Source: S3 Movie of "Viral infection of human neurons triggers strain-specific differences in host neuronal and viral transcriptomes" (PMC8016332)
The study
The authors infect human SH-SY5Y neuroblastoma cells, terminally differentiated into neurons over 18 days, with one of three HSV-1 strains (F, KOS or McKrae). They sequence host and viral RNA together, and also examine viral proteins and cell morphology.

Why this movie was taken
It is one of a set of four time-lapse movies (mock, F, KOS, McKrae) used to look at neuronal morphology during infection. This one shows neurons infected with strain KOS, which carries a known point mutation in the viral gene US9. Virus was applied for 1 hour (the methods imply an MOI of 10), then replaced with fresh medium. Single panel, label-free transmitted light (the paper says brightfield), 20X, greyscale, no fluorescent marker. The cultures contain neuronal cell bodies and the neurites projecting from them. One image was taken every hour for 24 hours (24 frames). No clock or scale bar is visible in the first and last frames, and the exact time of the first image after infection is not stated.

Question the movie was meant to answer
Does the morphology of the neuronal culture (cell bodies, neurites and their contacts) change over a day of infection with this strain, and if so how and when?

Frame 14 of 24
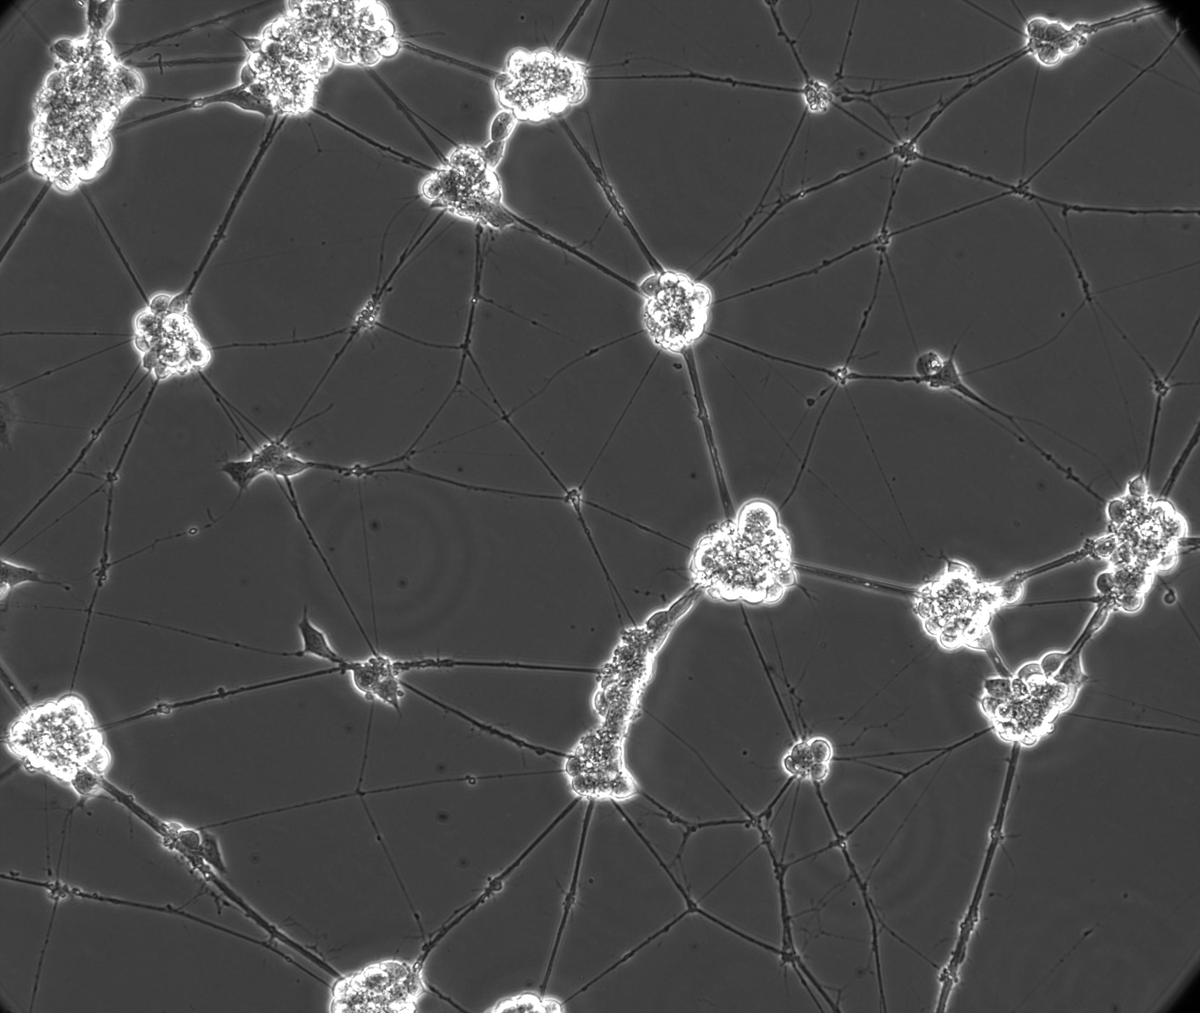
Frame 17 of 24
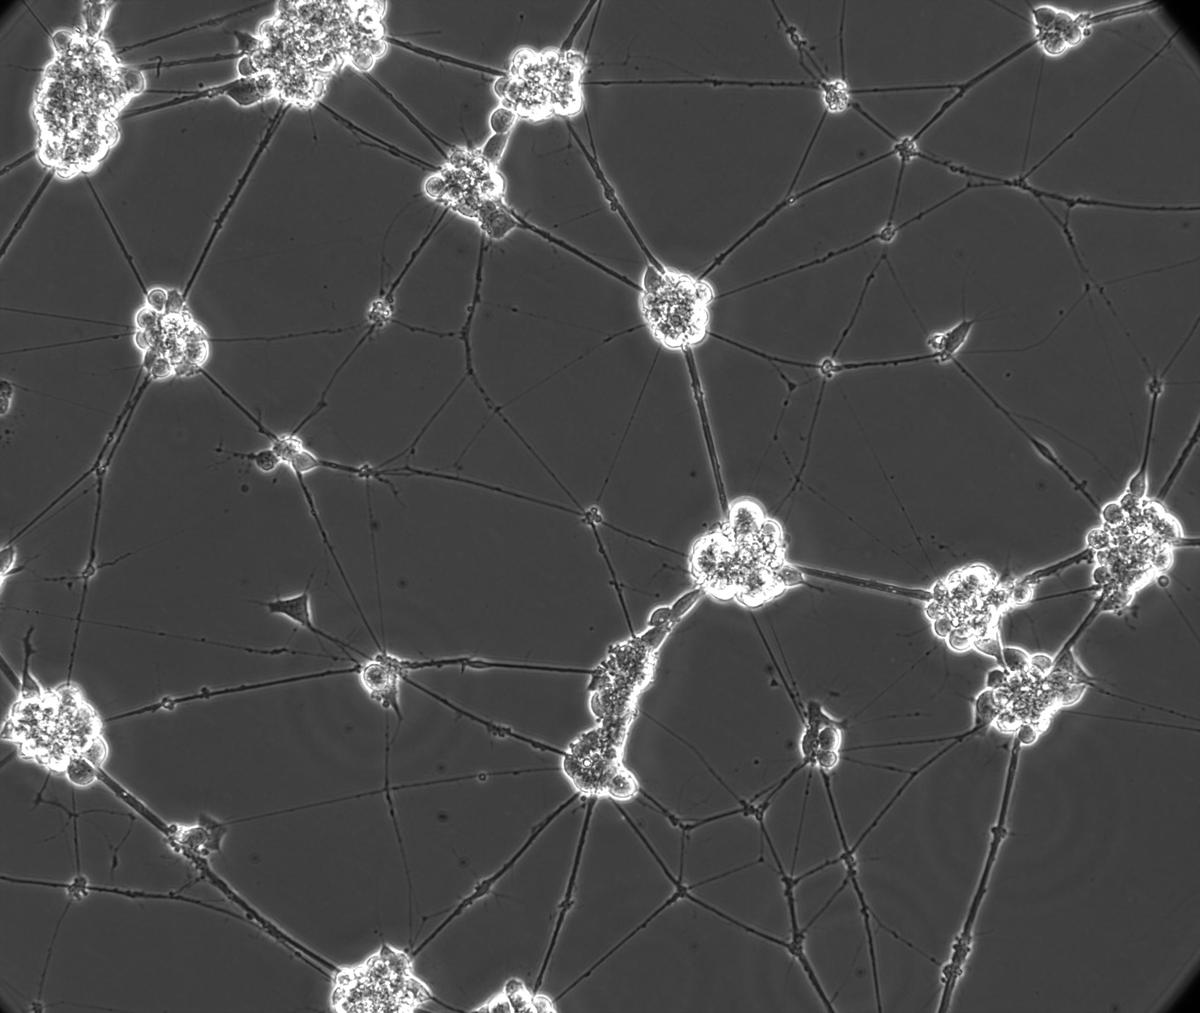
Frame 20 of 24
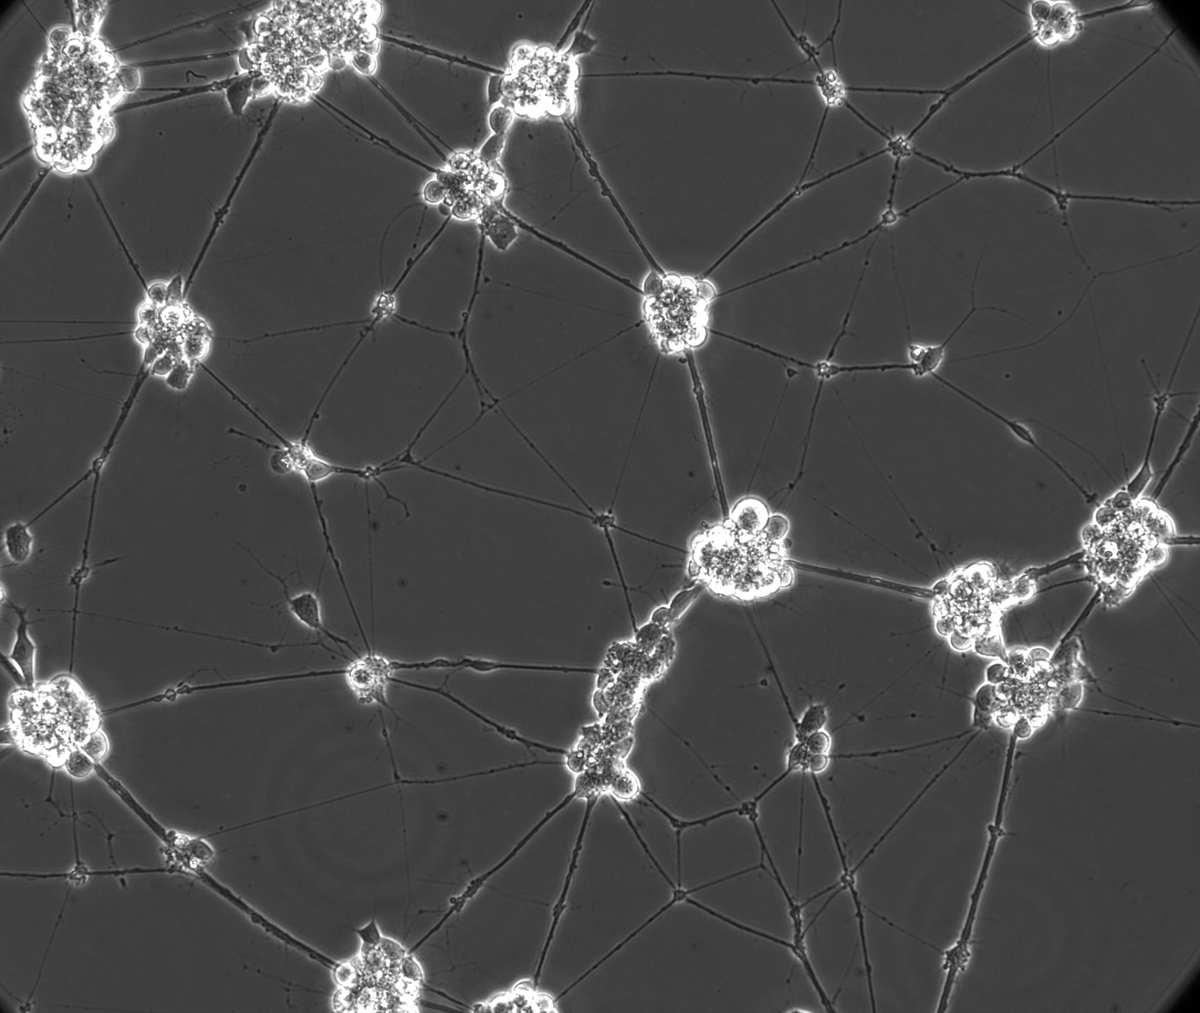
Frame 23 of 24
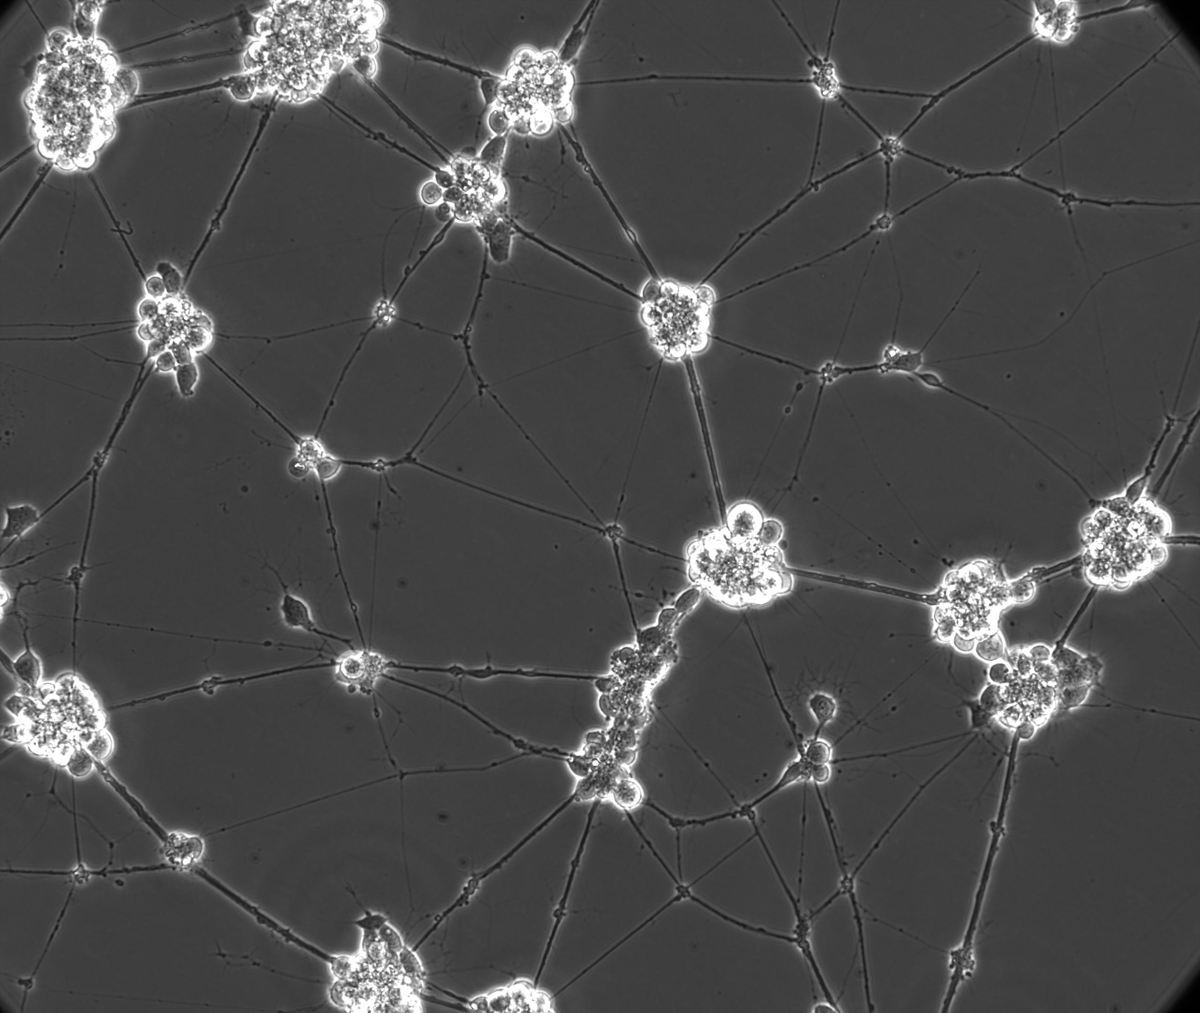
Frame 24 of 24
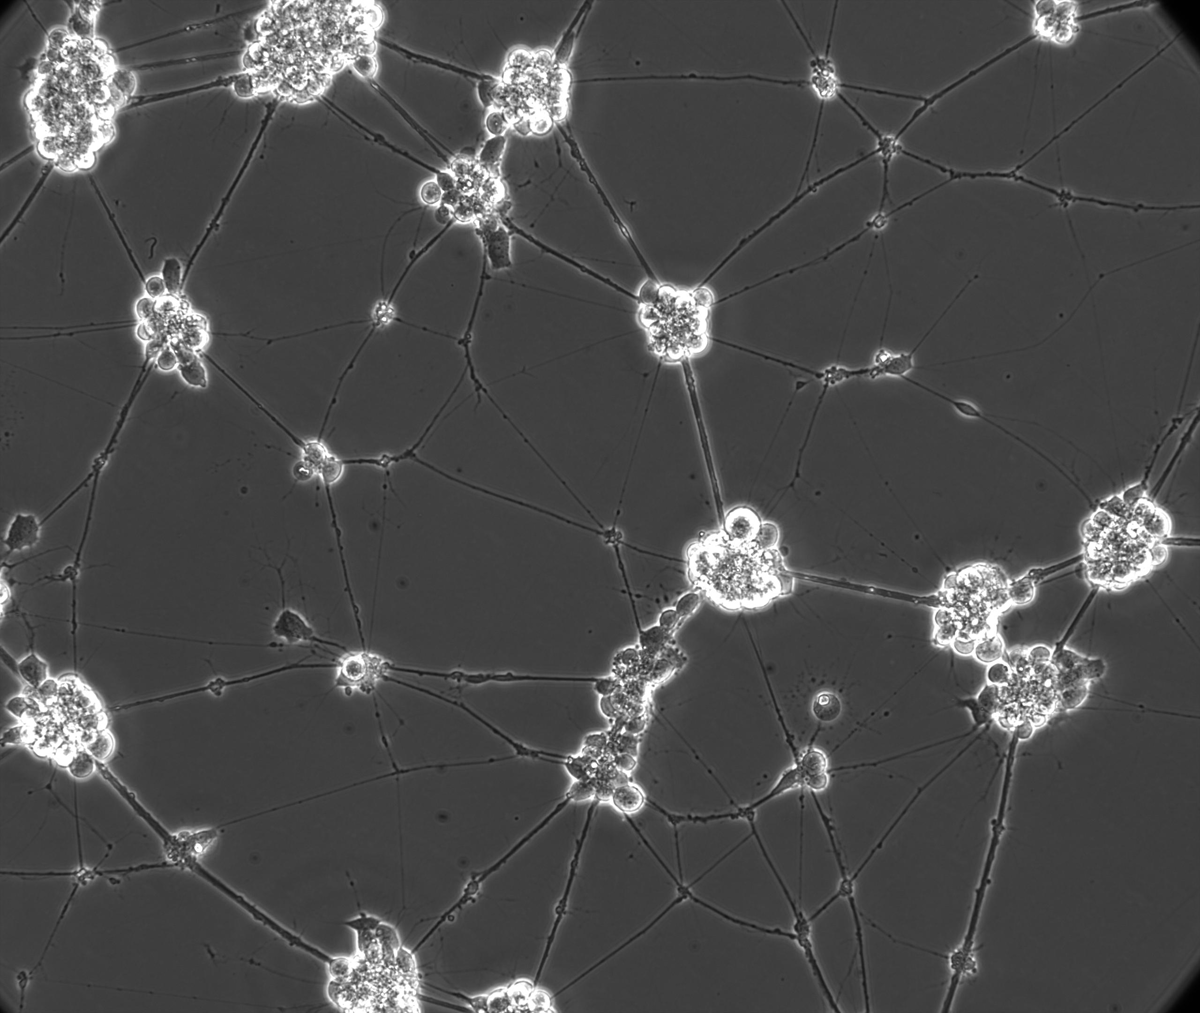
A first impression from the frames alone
A spindle-shaped swelling shuttles back and forth along one neurite cable. Seen: as the re-spread soma loses its triangular shape, a thickening forms just beyond it on the cable. It becomes a discrete spindle, travels more than halfway to the right-hand cluster by frame 17, returns, advances at frame 20, slides back through frame 23 and reverses again at frame 24. It stays one compact body, and the node it came from keeps its bodies. Known: neuronal somata can translocate along neurites, and boluses of cytoplasm or organelles also move in axons. Inference: repeated reversal fits opposing pulls from the two ends, or a small cell or cytoplasmic packet that uses the cable as a track. It is far too large to be a single virion. If it is an infected soma or viral cargo, it would be a cell-scale route between clumps that the background does not describe.

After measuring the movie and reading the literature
Small body shuttles along a nerve-fibre cable
In one herpes-infected nerve culture, a single spindle-shaped lump about a quarter of the volume of other travelling cells was seen at back-and-forth positions along one cable over nine hourly images; whole cell bodies also travel along nerve fibres in an uninfected dish, so nothing ties the movement to the virus.

What cannot be settled comes first. The movie has no nuclear, membrane or viral label and one image an hour, so whether this body has a nucleus, is infected, or is the same object from hour to hour is untested. The finding rests on one body on one cable in one movie.

The first reader's description of that body holds. A spindle sits on the cable between a two-soma node and the right-hand cluster, exactly one in each of frames 16 to 24. Its distance from the node reads 40, 94, 37, 44, 77, 34, 26, 9 and 48 micrometres, which is four changes of direction. A low lens is already there at frame 13, so the stated start is late. Stage drift is at most 3 pixels, and a granule farther along the cable stays put between frames 16 and 17 while the body moves 54 micrometres. It therefore moves along the cable and is not carried by it.

Its projected area stays at 96-115 square micrometres in the eight frames that could be measured, which favours one lasting object, although its estimated volume rises by about 40% from frame 16 to frame 22. Actin waves recur two or three times an hour, so a new wave in each image is possible. Those waves have filopodia and run mainly outward; this body is smooth and retreats in order over frames 20 to 23.

Whole somata also travel on neurites here: two cells in McKrae, mainly outward, and one in mock that goes out and returns. Infection is thus not required for a cell to move this way. Repeated reversal by a small body was found in none of the three other movies, in the views inspected.

Several measurements count against a whole cell. The volume, about 300-430 cubic micrometres, is a quarter or less of the three comparison cells. No nucleus is visible, and no third soma is seen leaving the node. The steps also exceed the average speed in one study of migrating neurons. A small or shrunken cell remains the leading account at about 45%, with a cytoplasmic packet or fragment close behind.

Opposing pulls, viral cargo and a route between clumps are untested or unsupported; the body reaches the cluster in none of the nine frames. The paper does not mention it, though it is visible unlabelled in Fig 5A and S4 Fig. The nearest papers opened describe travelling swellings and soma steps, not this shuttling.

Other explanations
1) Cytoplasmic packet inside the neurite, or an anucleate fragment (about 33%). For: small volume, no visible nucleus, arises beside the soma at frames 13-15, node keeps both bodies, area nearly constant. Against: stays compact for nine hourly frames and rounds up like a cell. Would need a nuclear dye.
2) A different growth-cone-like actin wave in each hourly frame (about 15%). For: such waves move 2-3 um/min, 2-3 per hour, so hourly images could alias; the 40% rise in volume does not exclude it. Against: those waves carry filopodia or lamellipodia and run mainly outward; here the body is smooth, single in 9 of 9 frames, and retreats in order over frames 20-23. Would need imaging every 1-2 min.
3) Cable sliding, node motion or stage drift (about 3%). Against: drift of 3 px or less and a granule that stays put while the body moves 54 um.
4) Debris stuck to the cable (about 2%). Against: tapered outline continuous with the cable, unlike the dark granules on it.
5) A virus-specific route between clumps (about 2%). Against: 1 mock cell moves out and back; 0 of 9 frames show arrival at the cluster.

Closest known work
Nearest by mechanism, opened: PMC5741660, growth-cone-like swellings that leave the soma and travel along hippocampal neurites. Same: a moving swelling from a soma. Differs: 2-3 um/min, filopodia, mainly outward, uninfected rat neurons.
Nearest for soma movement, opened: PMC3062553, SVZ neurons with a cytoplasmic dilation and stepwise soma translocation, about 8-15 um/h. Differs: slower, passages read describe forward movement, no infection.
Also opened: PMC7118143, human iPSC dopaminergic neurons migrating along the cell long axis; no repeated reversal in the passages read. PMC8016332 (source): no mention of this body.
Seen as abstracts only: PMC5532600 (dilation in migrating neurons), PMC4245908 (axophilic migration), PMC12341899 (enucleated cells can locomote).
What is left as new: one body of reduced size with 4 reversals on one cable. No search returned an HSV-1 paper describing this, within open-access titles and abstracts only.

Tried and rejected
Stage drift and duplicate frames: rejected. Cable carried as a whole: rejected by the stationary granule at frames 16-17, with the fork as weaker support. Automatic halo-peak tracking failed at frames 14 and 20. Halo-to-halo width overstated size, so an inner-edge measure was used; it was also applied to the McKrae and mock cells. A second KOS candidate, the granular lumps on the lower-right cable, merge and do not shuttle; the F cable body followed settles in one place.

